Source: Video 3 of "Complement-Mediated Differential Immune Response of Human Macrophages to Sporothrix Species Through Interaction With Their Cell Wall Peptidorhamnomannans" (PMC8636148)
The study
The authors put yeast cells of two fungi that cause sporotrichosis, S. schenckii and S. brasiliensis, together with macrophages grown from human blood monocytes, and test how serum, cell-surface receptors and the fungal cell wall affect the interaction.

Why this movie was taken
It is the long recording of live S. brasiliensis yeasts with macrophages, in medium with 10% whole (not heat-inactivated) human serum at 37°C; the other two videos cover the first 30 min. Single panel, spinning-disk confocal. Green: FITC, applied to the yeasts before mixing. Red: LysoTracker Red DND-99, a dye for acidic compartments, loaded into the macrophages. Grey: transmitted-light view. The methods give 3 yeasts per macrophage and a start about 5 min after mixing. The caption says 1 min intervals, up to 18 h; the printed clock runs from 0 to about 3 h over 91 frames (about 2 min per frame if read as h:min:s), so the true timing is unsure. No scale bar is visible.

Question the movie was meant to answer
What happens to the yeasts and the macrophages when they are kept together over a long period?

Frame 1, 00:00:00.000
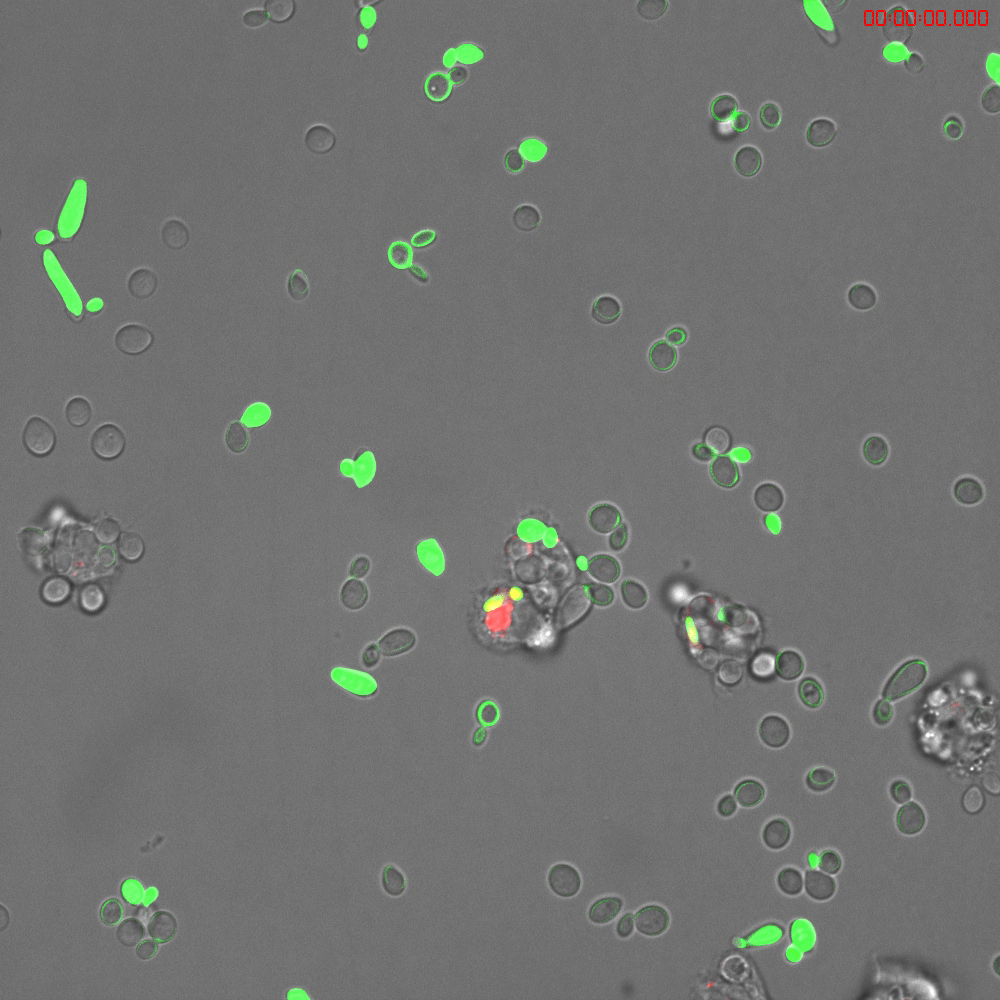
Human macrophages normally engulf yeasts through receptors for fungal wall sugars and for serum opsonins, then fuse the phagosome with lysosomes to acidify and digest the contents. Here the serum is not heat-inactivated, so complement can probably coat the S. brasiliensis walls and aid uptake. The experiment asks who prevails: whether macrophages contain the yeasts, or yeasts survive, bud and damage their hosts.

Uptake is already well advanced, as expected a few minutes after mixing. A few macrophages, several packed with round yeast bodies, sit among many free yeasts, and further yeasts touch their surfaces. In the central cluster, one macrophage holds a large LysoTracker-rich acidic compartment against two FITC-labelled bodies that also carry LysoTracker signal, which suggests that lysosomes have reached these phagosomes, although dye entering the yeasts themselves could look similar. Other macrophages show only faint LysoTracker, so acidification or dye loading differs between cells.

Many free yeasts carry attached buds, though a still frame cannot show whether they are growing. FITC outlines the wall of many yeasts but fills others completely; the filled ones are probably permeable, perhaps dead, cells whose internal proteins took up the dye. Weakly labelled yeasts are visible only by transmitted light, so FITC alone would undercount the fungus.

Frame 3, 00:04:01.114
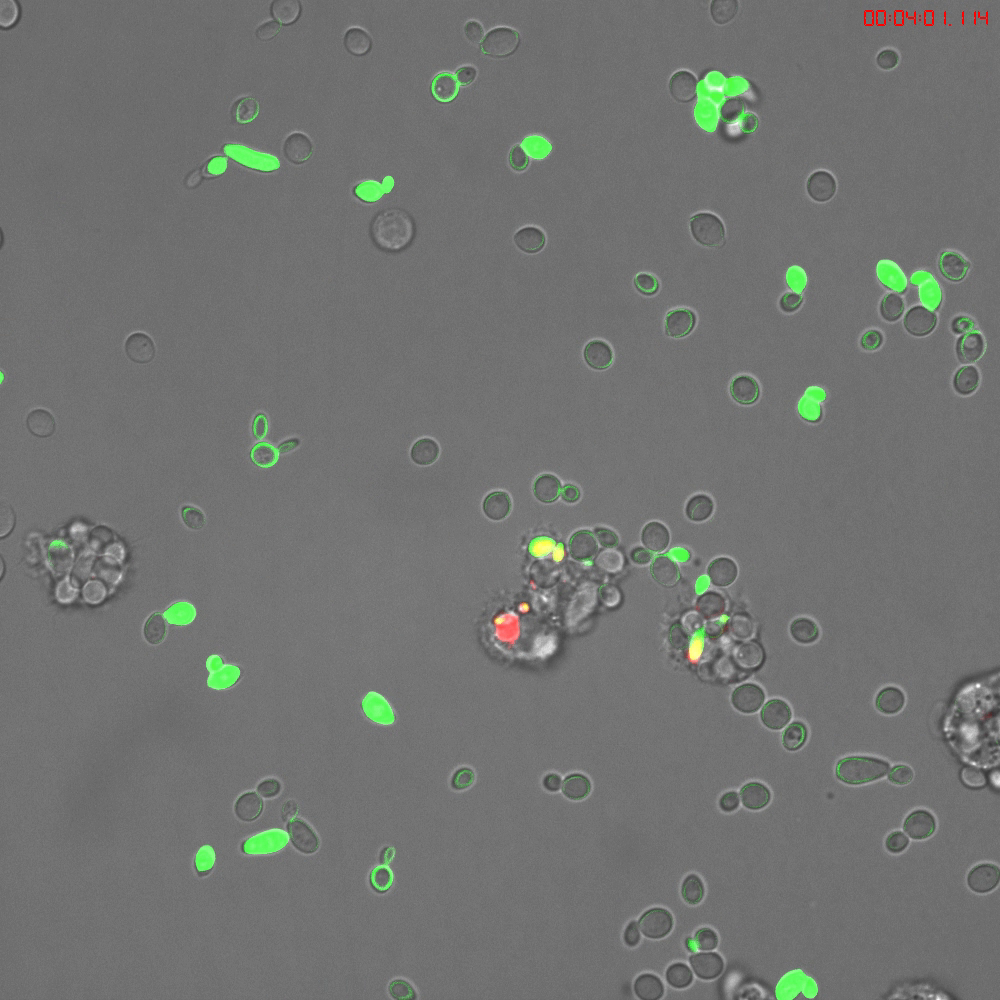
Macrophages are acidifying phagosomes on a scale of minutes. In the upper macrophage of the central cluster, a FITC-filled yeast and its bud carried little LysoTracker signal at first and gained it steadily, the smaller body last, which probably reflects lysosome fusion and proton pumping. The elongated yeast in the neighbouring macrophage also becomes richer in LysoTracker. Free FITC-filled yeasts gain none, so dye entry from the medium is unlikely to explain the earlier double labelling, although dead yeast contents could still bind dye delivered by lysosomes.

In the lower central macrophage, the two FITC-positive bodies beside the large acidic compartment shrink to small remnants. Acid quenching of FITC or digestion could do this, but so could their moving out of the optical section.

Free yeasts drift with the medium, and some lodge against macrophages; this passive delivery probably feeds uptake. Yeasts that can be followed show no clear bud growth, and many unacidified yeasts remain inside or on macrophages.

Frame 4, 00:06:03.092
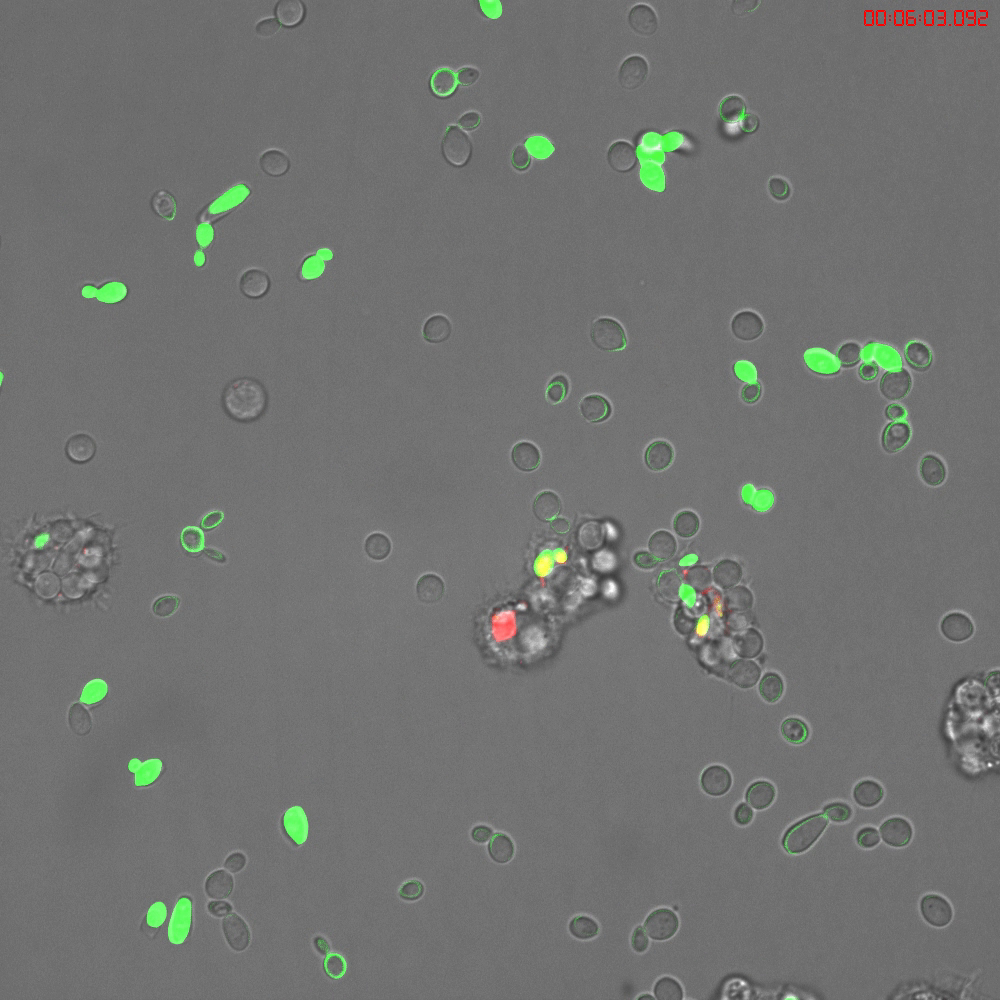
The macrophages now hold yeasts firmly against the medium's drift. Loose yeasts have moved well away, but the chain on the right-hand central macrophage stays attached and is drawn slightly inward, against the drift. Receptor binding coupled to actin-driven pulling is a likely cause. A neighbouring budded group also closes up against this cell, and one of its FITC-filled bodies now lies at the macrophage's edge with little LysoTracker, so it is captured but not yet detectably acidified. New thin LysoTracker-positive structures nearby are probably lysosomes or tubular endosomes gathering at the contact. Drift alone does not prove capture, because some yeasts away from any macrophage also stay put, probably stuck to the dish.

In the upper central macrophage, both bodies of the budded yeast keep their LysoTracker signal. In the lower one, the last FITC remnants have disappeared beside the persistent acidic compartment, through quenching, digestion or movement out of focus. The far-left macrophage looks broader, with fine surface projections, but shows only traces of acidification. Trackable free yeasts still show no clear bud growth.

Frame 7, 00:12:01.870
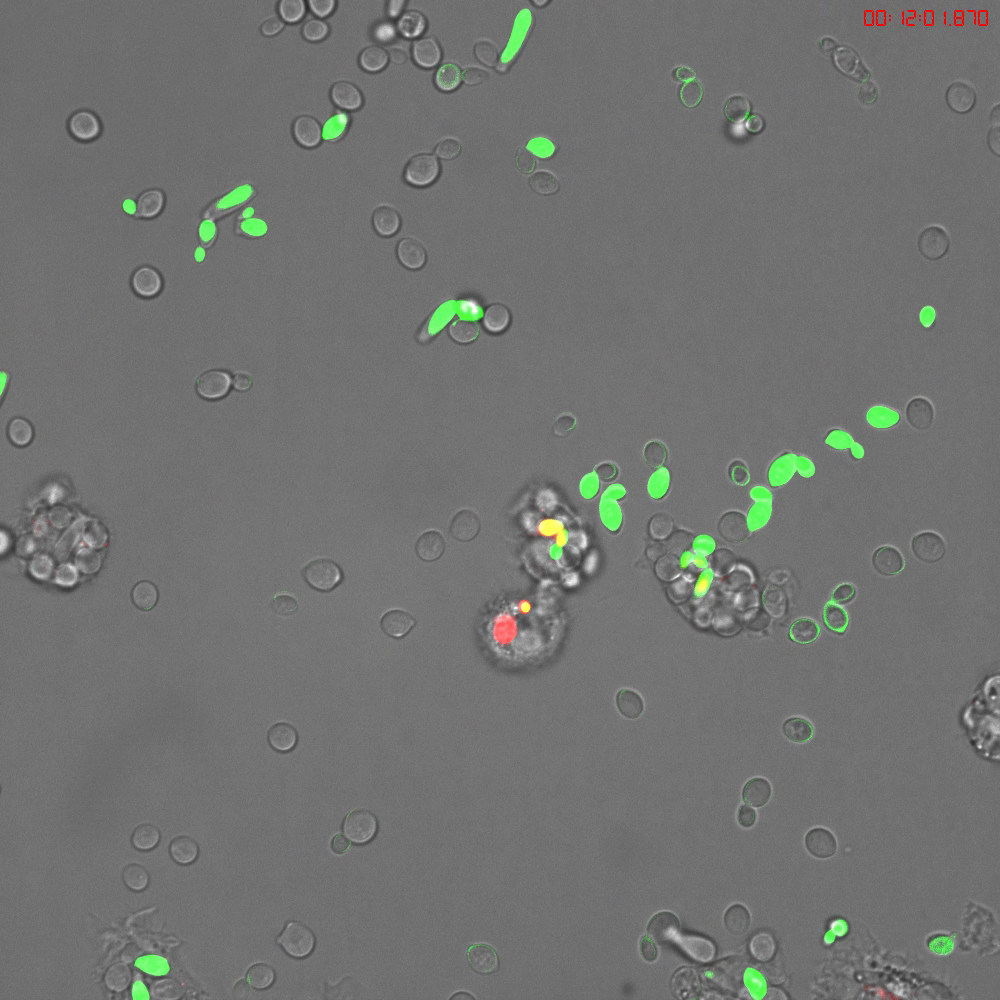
Capture and acidification are now proceeding side by side, probably at each phagosome's own pace. The medium carries a FITC-filled budded yeast to the right-hand central macrophage, which holds it while other yeasts drift past, supporting passive delivery followed by adhesion. Just inside, an earlier captured FITC body begins to gain LysoTracker signal, so lysosomes have probably started fusing with its phagosome.

In the far-left macrophage, a FITC body acquires LysoTracker and then disappears within minutes, through acid quenching, digestion or movement out of focus. The lower central macrophage regains a small spot carrying both labels beside its acidic compartment, so the earlier loss of FITC there was not necessarily digestion. The upper one becomes more compact and shows another FITC body without LysoTracker, either newly engulfed or newly in focus.

Spread macrophages with thin, ruffled edges advance into the lower field, evidence of active crawling. One stationary free yeast's daughter lengthens slightly but steadily, from about three-quarters of a mother-cell diameter at the start to about one by 12 minutes. Fungal growth may therefore already be under way, although tilting could contribute to so small a change.

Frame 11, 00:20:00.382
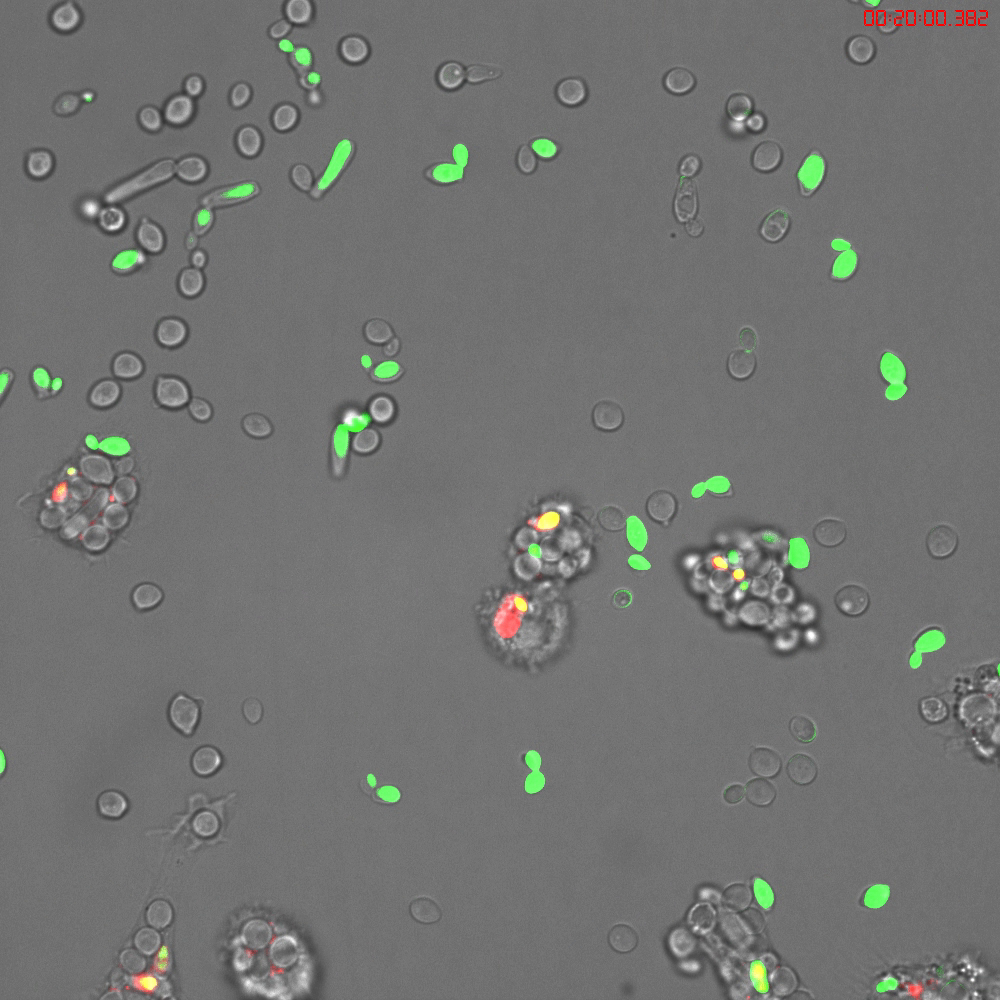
Acidification is spreading to more phagosomes in more macrophages, though still unevenly. The lower-left macrophage's two FITC bodies, both free of LysoTracker at 12 minutes, gain it one after the other. A body in the lower-right cell also turns LysoTracker-positive, and the right-hand central macrophage now holds two small double-labelled bodies. In the upper central cell, one FITC body stays unacidified, so that phagosome is probably immature, or the yeast may still be at the surface.

The far-left macrophage shows a double-labelled body again, so its earlier disappearance was probably a focus change rather than digestion. This cell crawls inward, extends fine projections and holds a FITC-filled budded yeast at its edge. The lower-left cell sends out a long process whose spiky, ruffled tip now surrounds a yeast: active searching as well as passive delivery.

Adhesion can fail: part of the chain on the right-hand macrophage drifts off as that cell bunches up. A newly arrived, yeast-packed macrophage shows only small LysoTracker spots between its yeasts. The free fungus is growing: the stationary yeast's daughter lengthens from about one to about 1.4 mother-cell diameters, its new length carrying no FITC, and several other free yeasts show pointed poles, probably the first sign of new outgrowths.

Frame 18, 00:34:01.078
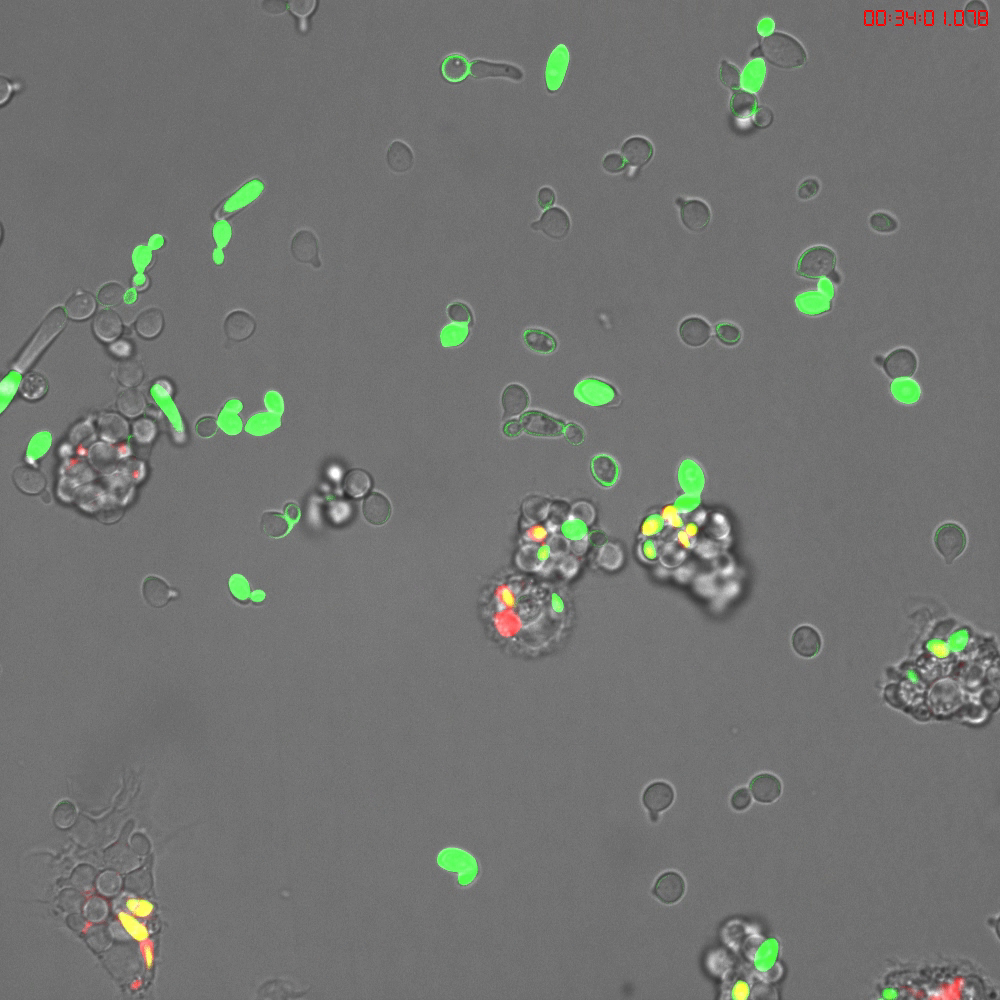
The macrophages now show how long capture and acidification can take. Two neighbouring FITC bodies are caught by different cells of the central pair around 24 minutes, and both still lack LysoTracker. FITC bodies that reach the right-hand macrophage at about the same time sit unacidified at its edge, then two show overlapping LysoTracker signal by 34 minutes, consistent with lysosome fusion. A focus shift in this last frame may exaggerate that final step.

The right-edge macrophage reaches a budded yeast with a ruffled extension and draws it in, direct evidence of active capture. The lower-left cell has crawled forward into view as a spread cell holding three strongly double-labelled bodies.

Fungal growth is now plain and widespread. From about 22–26 minutes, several free yeasts put out narrow, blunt outgrowths, well before the refocus at 34, and the stationary yeast's daughter reaches about two mother-cell diameters. Uptake is therefore probably competing with fungal growth outside the macrophages. Such an early start also hints that the clock may understate the true time.

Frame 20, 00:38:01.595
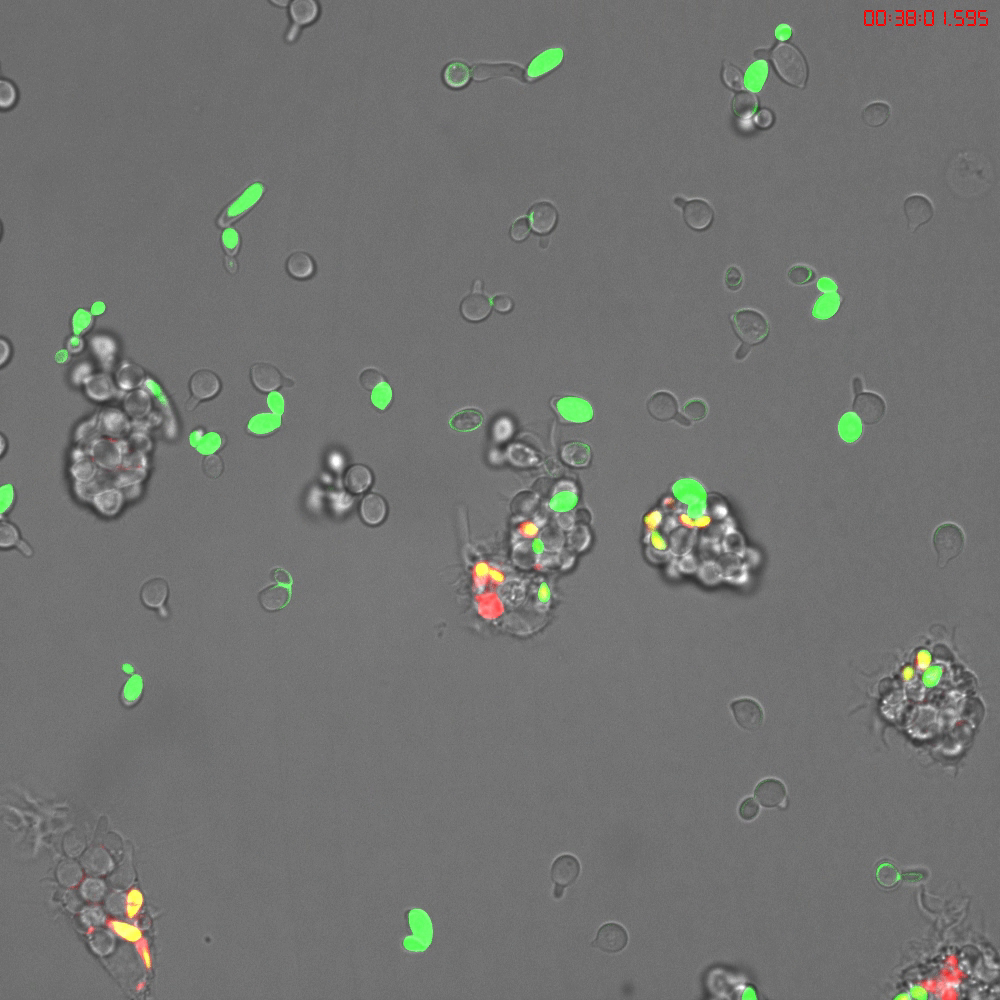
Phagosomes caught late are now maturing, while the free fungus grows. In the lower central macrophage, a FITC body without LysoTracker at 34 minutes gains it progressively, and a small body in the right-edge cell does so within about two minutes. The large FITC body in the upper central cell remains unacidified, so its delay is probably local to that phagosome or reflects incomplete engulfment.

The macrophages also search more actively. The upper central cell sends thin projections among neighbouring yeasts, the right-edge cell bristles with them, and the lower-right cell extends a ruffled process toward a budded yeast. The right-hand central macrophage draws its attached FITC-filled pair inward, still without LysoTracker.

Many free yeasts now carry longer, narrow buds, which strengthens the earlier evidence of growth. Most of these buds have little FITC, as expected if their wall was made after labelling. FITC-filled yeasts show no clear elongation, consistent with their being dead.

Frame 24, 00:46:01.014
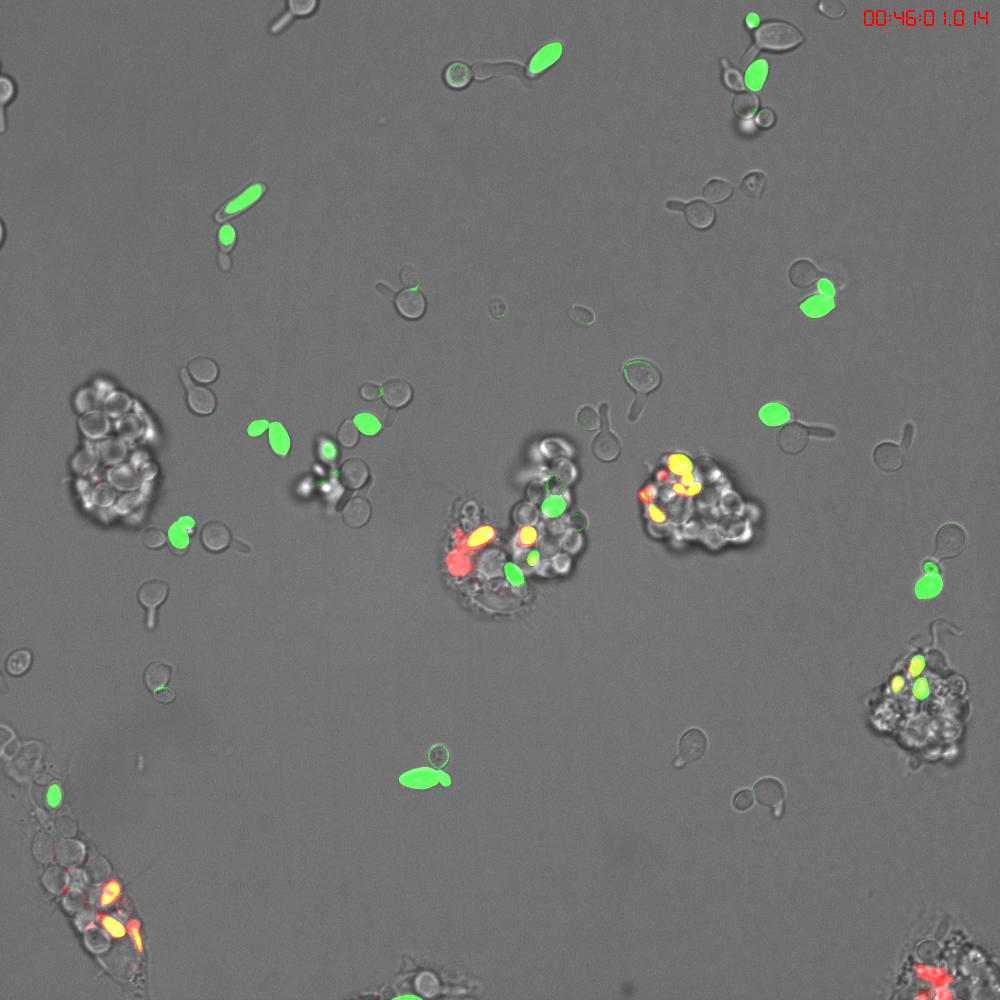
Engulfed yeasts are acidified within minutes once a phagosome matures. The FITC-filled pair drawn in by the right-hand central macrophage gains LysoTracker between 38 and 42 minutes and keeps it, consistent with rapid lysosome fusion. In the lower central cell, a double-labelled body gives way at 46 minutes to a FITC body with almost no LysoTracker. Leakage would brighten FITC by raising the pH, but this body is nearly twice as large as the one before, so another yeast, or a turn of the cargo, is the likelier explanation. The large FITC body in the upper cell remains unacidified.

The lower-left macrophage's ruffled process contacts a FITC body at 44 minutes and holds it by 46, still without LysoTracker. The far-left macrophage loses an adjacent FITC-filled chain to drift.

Free yeasts continue to grow: stationary cells extend their narrow, poorly labelled buds into short tubes, some about a cell diameter long, so fungal growth outside the macrophages is outpacing capture there.

